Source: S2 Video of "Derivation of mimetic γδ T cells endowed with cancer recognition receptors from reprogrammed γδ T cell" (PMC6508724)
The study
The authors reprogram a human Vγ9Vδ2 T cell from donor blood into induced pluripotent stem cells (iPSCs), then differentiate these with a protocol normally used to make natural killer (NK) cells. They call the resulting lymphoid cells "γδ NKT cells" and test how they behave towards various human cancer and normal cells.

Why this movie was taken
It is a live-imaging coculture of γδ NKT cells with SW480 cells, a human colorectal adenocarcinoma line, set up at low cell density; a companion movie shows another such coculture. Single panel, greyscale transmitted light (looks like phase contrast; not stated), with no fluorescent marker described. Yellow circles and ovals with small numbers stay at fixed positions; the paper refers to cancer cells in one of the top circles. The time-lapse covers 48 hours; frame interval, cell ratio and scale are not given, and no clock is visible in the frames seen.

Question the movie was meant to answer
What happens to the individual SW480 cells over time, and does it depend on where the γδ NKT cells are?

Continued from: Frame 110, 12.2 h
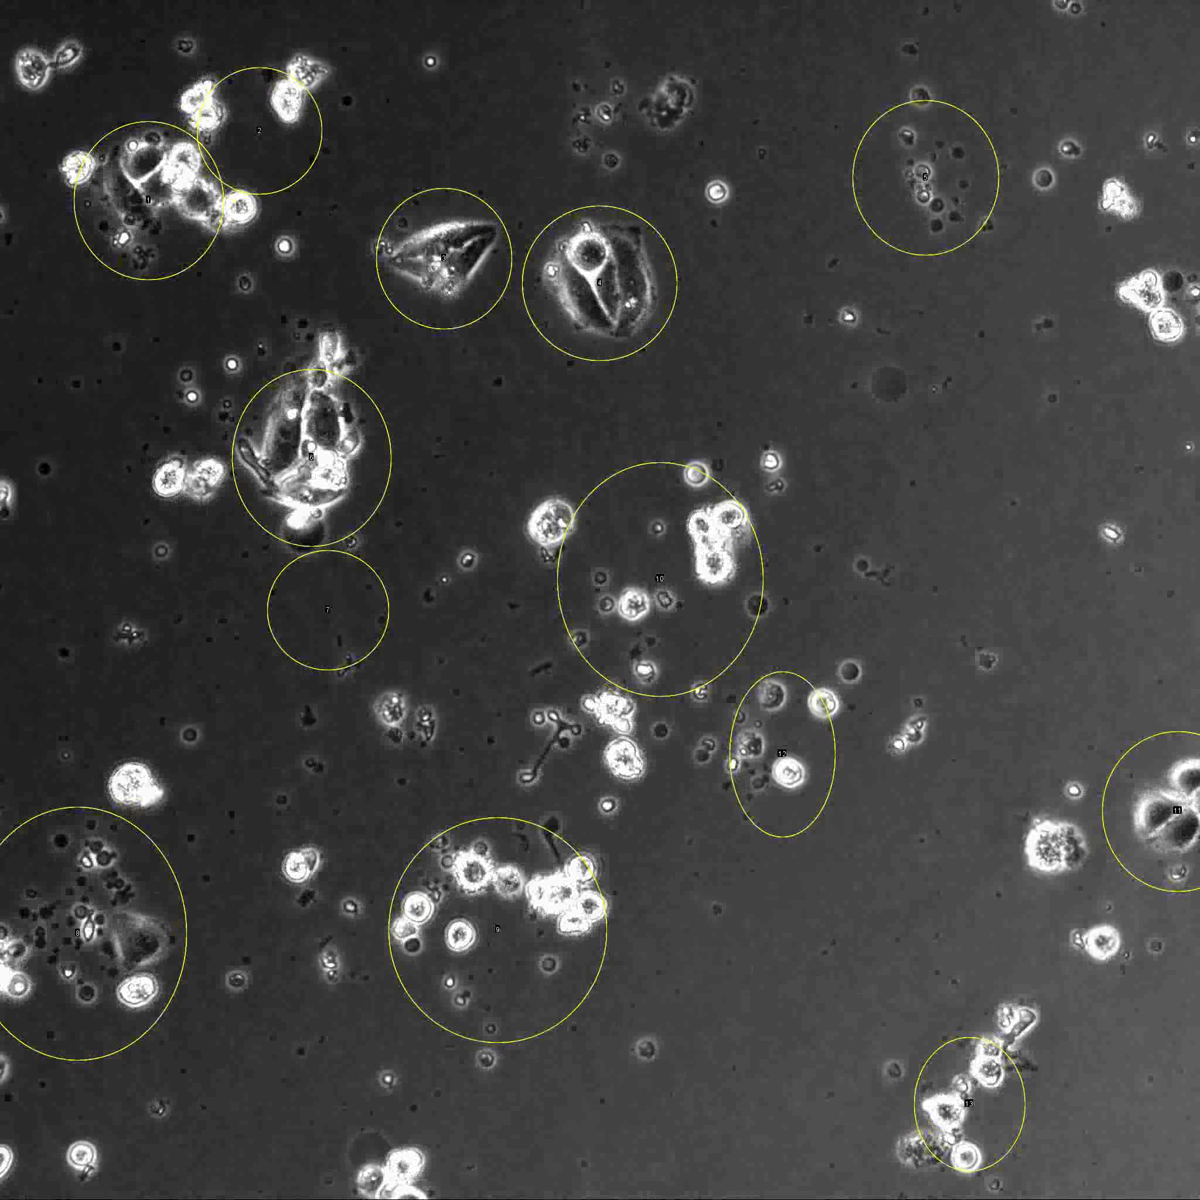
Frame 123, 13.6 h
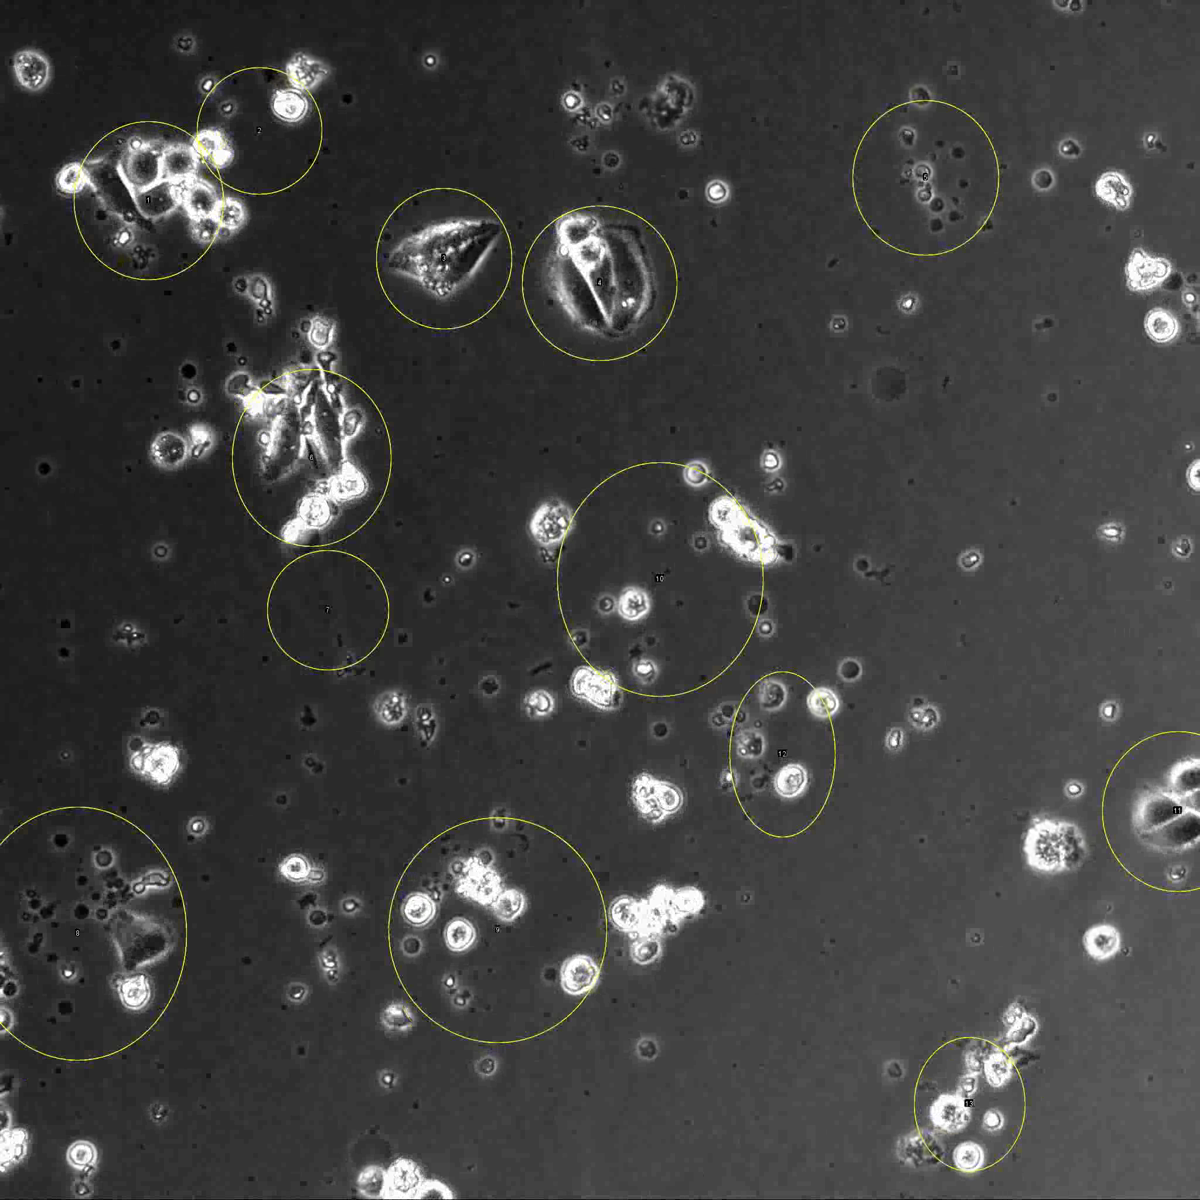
Tumour division and lymphoid attack now proceed side by side. In island 4, the smooth sphere persists until 13.1 h, then gives way by 13.2 h to two rounded, abutting cells. This supports mitosis, and the neighbours stay spread, so division can still be completed in this coculture.

Island 6 is under heavier attack. Small cells gather along its upper edge, with long processes extending outward from 12.6 h, while two upper cells narrow and gaps open between them. The flat cell at the bottom of the sheet shortens at 12.6 h and is gone by 13.1 h, with round, granular cells in its place. Loss of cortical tension or adhesion therefore seems to come just before collapse, although no death marker confirms it.

Beside island 9, a whole clump leaves the circle between 12.4 and 12.8 h but drops one round cell, consistent with lymphocytes towing loosened remains. Nearby, an isolated cell retracts its long process into a compact body by 12.6 h, then approaches a remnant, which supports an active lymphoid identity.

Island 1 still holds several cells with sharp borders, and island 8's last flat cell persists although small cells crawl across it around 12.6 to 13.3 h, so contact still does not guarantee prompt death.

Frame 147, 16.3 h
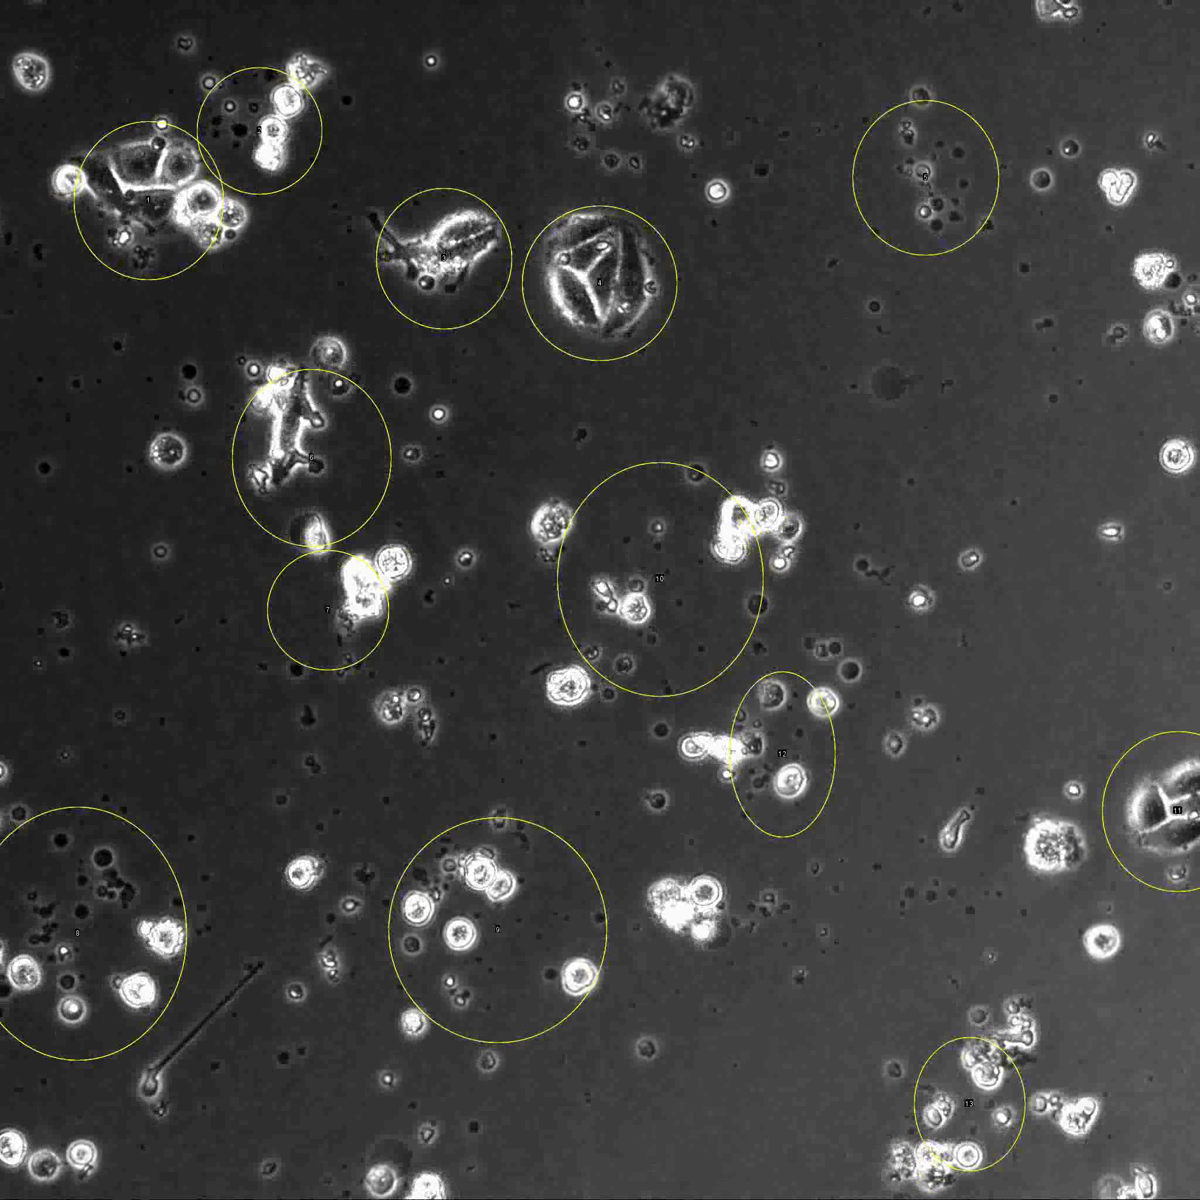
Lymphoid attack now breaks down three long-lasting islands, while a tumour division nearby runs to completion. In island 6, flat carcinoma cells narrow under clustered small cells until a thin, ragged column remains; one of them rounds up by 15.7 h. The loosened cells leave as a bright clump, reaching the empty site of island 7 between 16.1 and 16.3 h. Failing adhesion probably freed them, and attached lymphocytes may have towed them.

Island 3, unharmed by earlier visits, is approached by a lymphoid cell with a long process from 14.1 h and contacted at that side by 15.4 h. Its lower cell then contracts into a granular strip by 16.3 h, with dark, footed arms around it that are probably lymphoid, while the upper cell stays spread. This fits delayed or cumulative injury, though death is not established. Island 8's last flat cell is touched by a long stretched cell from 15.3 h, holds until 16.0 h and is a bright granular mass by 16.2 h, so here collapse follows contact by less than an hour.

In island 4, the rounded pair flattens and forms sharp three-way borders, strengthening the case for mitosis. Island 1 also keeps spread cells, so killing remains uneven.

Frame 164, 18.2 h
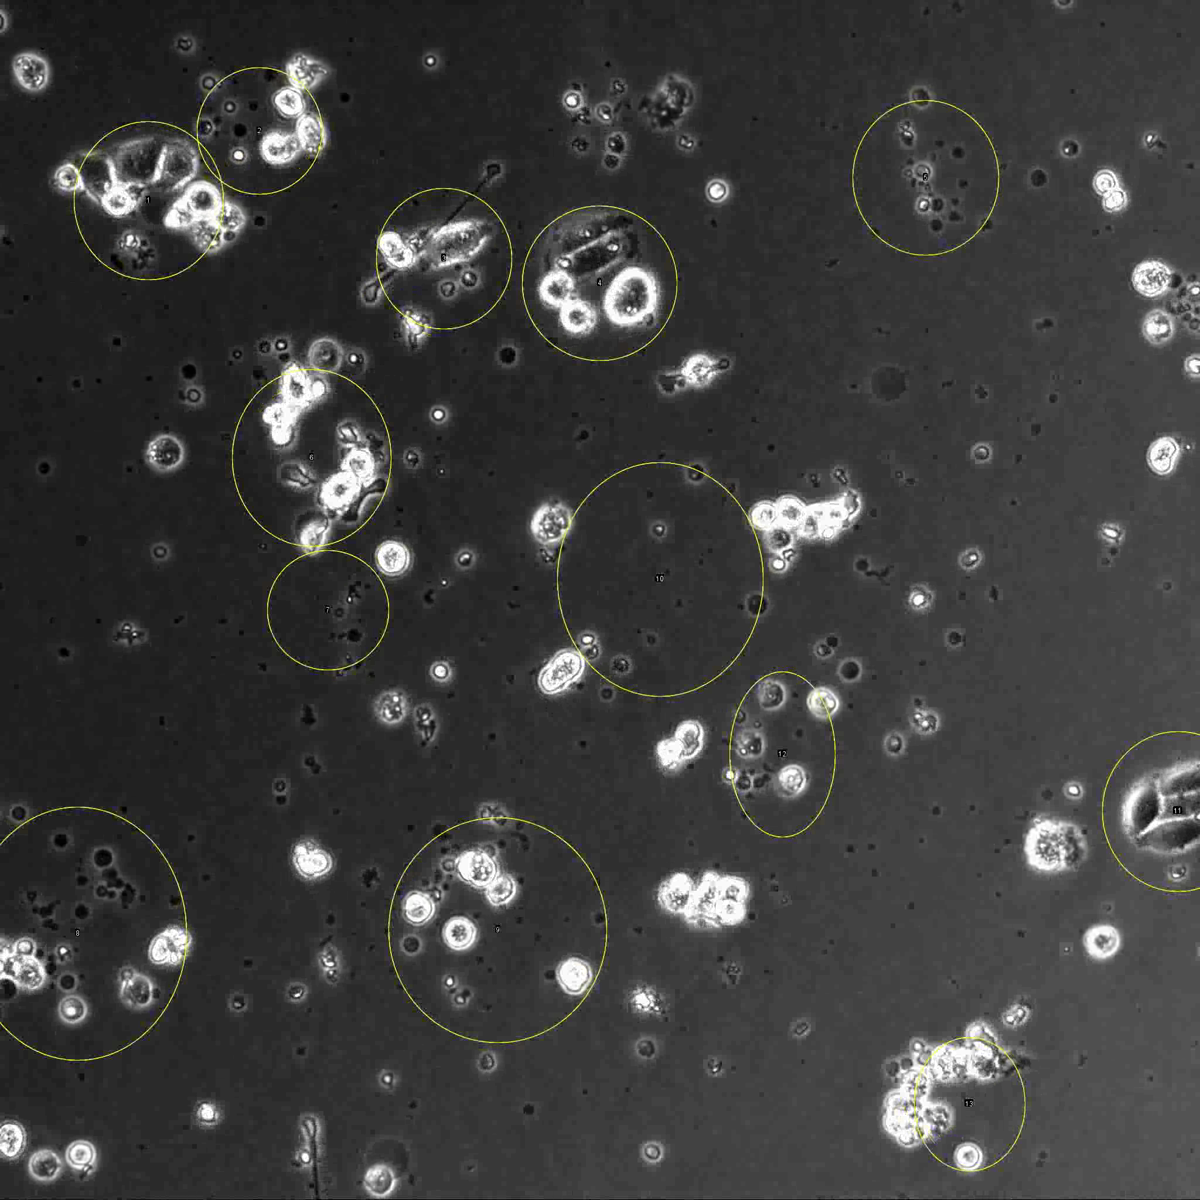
Tumour division and lymphoid attack continue side by side. In island 4, a spread cell rounds into a smooth sphere by 16.9 h and becomes two abutting cells by 17.7 h, again fitting mitosis. The roughly four hours since the previous division is short for a full cell cycle, so a different cell probably divided. Another neighbour rounds by 18.2 h, probably also entering mitosis, though detachment remains possible.

Island 6 finally gives way: its narrow, flat column holds until 17.9 h, then is replaced by rounded bright cells by 18.0 h. A long, stretched cell comes alongside beforehand, fitting delayed lethal injury.

Lymphocytes probably tow the last remnant out of island 10. It travels several cell diameters toward island 4 after 17.5 h while nearby cells stay put, and elongated small cells flank it by 18.2 h.

In island 3, the contracting cell becomes a round, bright body by 16.5 h and is drawn to the side with long forms attached at 16.6 h. Only one of the two cells stays spread, narrower than before, so the attack has removed its neighbour.

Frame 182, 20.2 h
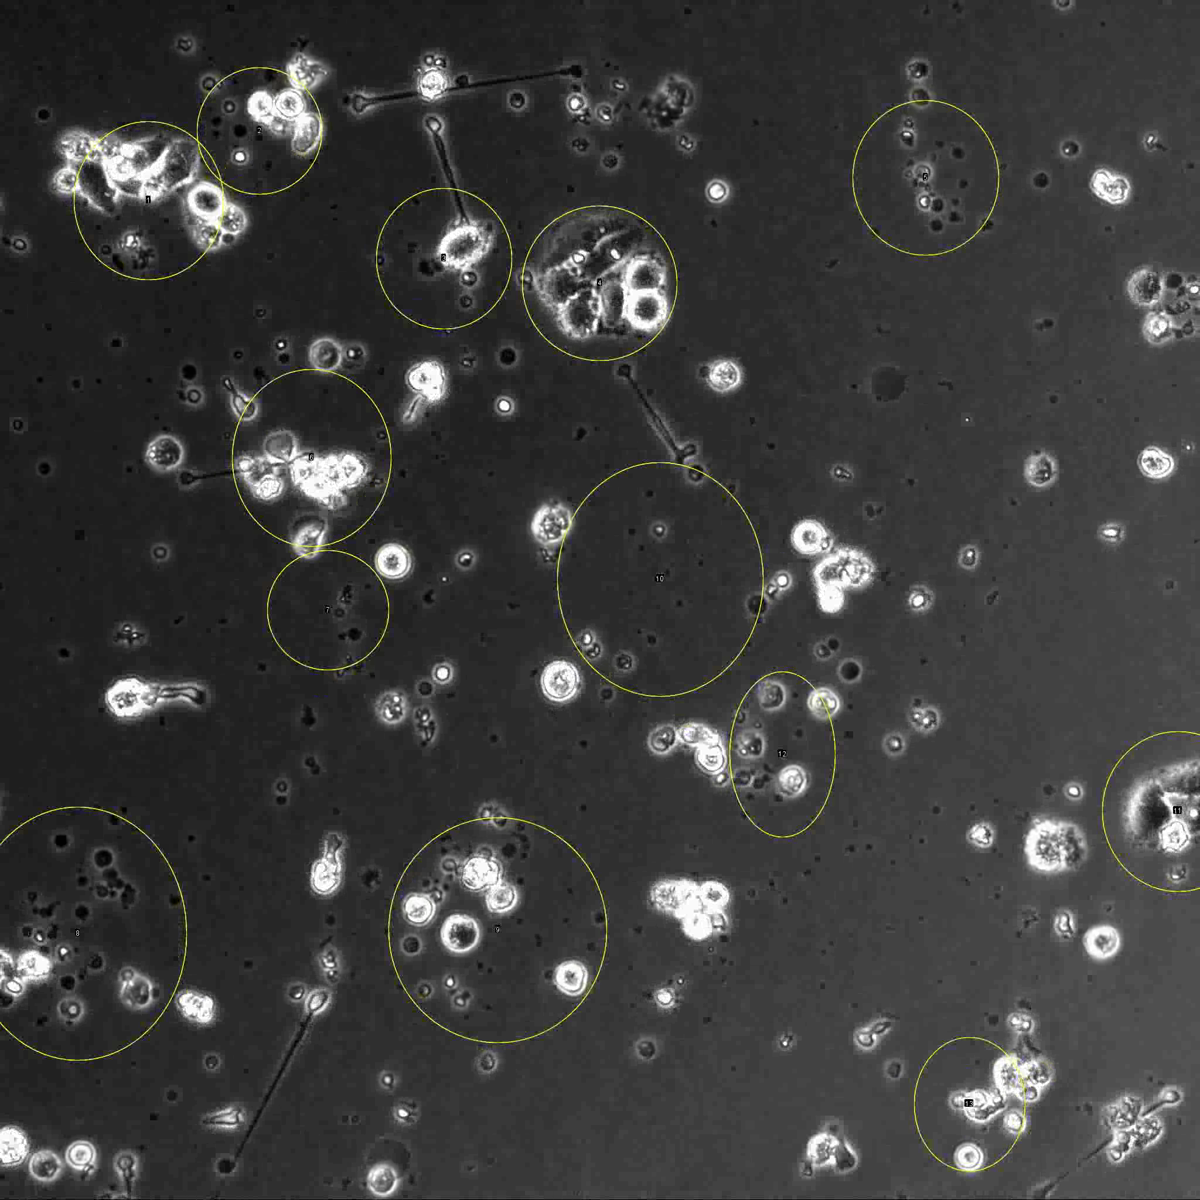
The last carcinoma islands both divide and come under attack. In island 4, the rounding cell stays a smooth sphere until 19.0 h, becomes three-lobed at 19.1 h and separates into three abutting cells by 19.3 h. One flattens by 20.2 h while the other two stay round. This is mitosis, but apparently three-way, as an extra spindle pole would produce; in other colorectal lines such divisions are rare and often fail to finish [PMC2719800]. The earlier pair flattens back into the island over the same interval.

Island 11 gives the tightest link yet between contact and collapse: a small, tailed lymphoid cell reaches its lower margin at 19.1 h, and the carcinoma cell touched retracts at 19.2 h and is a bright mass by 19.3 h, while its neighbours keep their borders. A hit that acts within about 20 minutes is plausible for granule killing, although earlier unseen contacts could have prepared it.

In island 3, an elongated lymphoid cell probes the remaining cell from 19.3 h, and that cell narrows and brightens by 20.2 h, probably losing adhesion. Island 1 also becomes more ragged.

Below island 4, an elongated cell separates from a round body by 19.5 h and stretches into a long, thin form by 20.2 h. Some "processes" are therefore probably whole lymphoid cells. Island 13's clump breaks up as its pieces move apart, which fits lymphoid towing.

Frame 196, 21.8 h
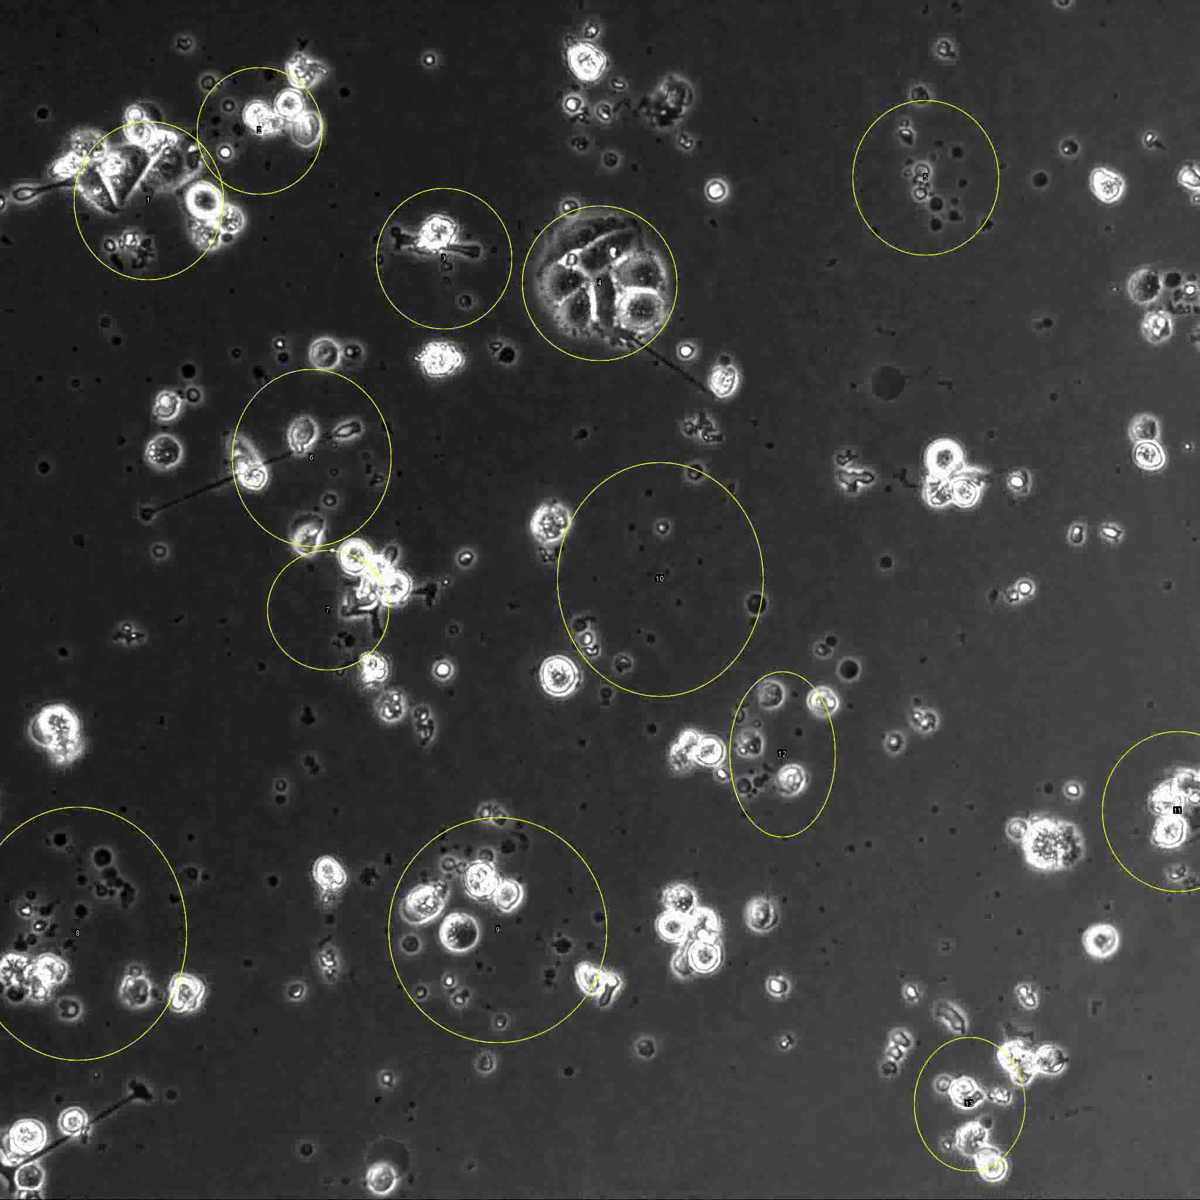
Tumour division and loss of attachment still run in parallel. In island 4, the daughters of the three-way division spread one after another: the first is a narrow, flat cell by 20.5 h, the second flattens by about 21 h, and the last is still thick-edged at 21.8 h although sharp borders now join them all. The island remains intact although a long, probably lymphoid cell lies at its lower margin from 21.4 h.

Island 11 takes the opposite course: its upper cell is lost by 20.4 h, and the remaining flat cell holds until 20.9 h, then is a round bright mass by 21.0 h. That abrupt loss of adhesion fits apoptosis. A small body sits at its edge from 20.7 h, but whether that contact triggered the loss is unclear. In island 3, the cell narrowing at 20.2 h is a compact, granular body by 21.0 h, and by 21.8 h a thin, footed form lies beneath it, so it has probably detached with a lymphoid cell underneath.

The bright clump in island 6 moves out to the edge of island 7, and another near island 10 travels several cell diameters the other way. Most isolated round cells stay put, again favouring lymphoid towing over flow.

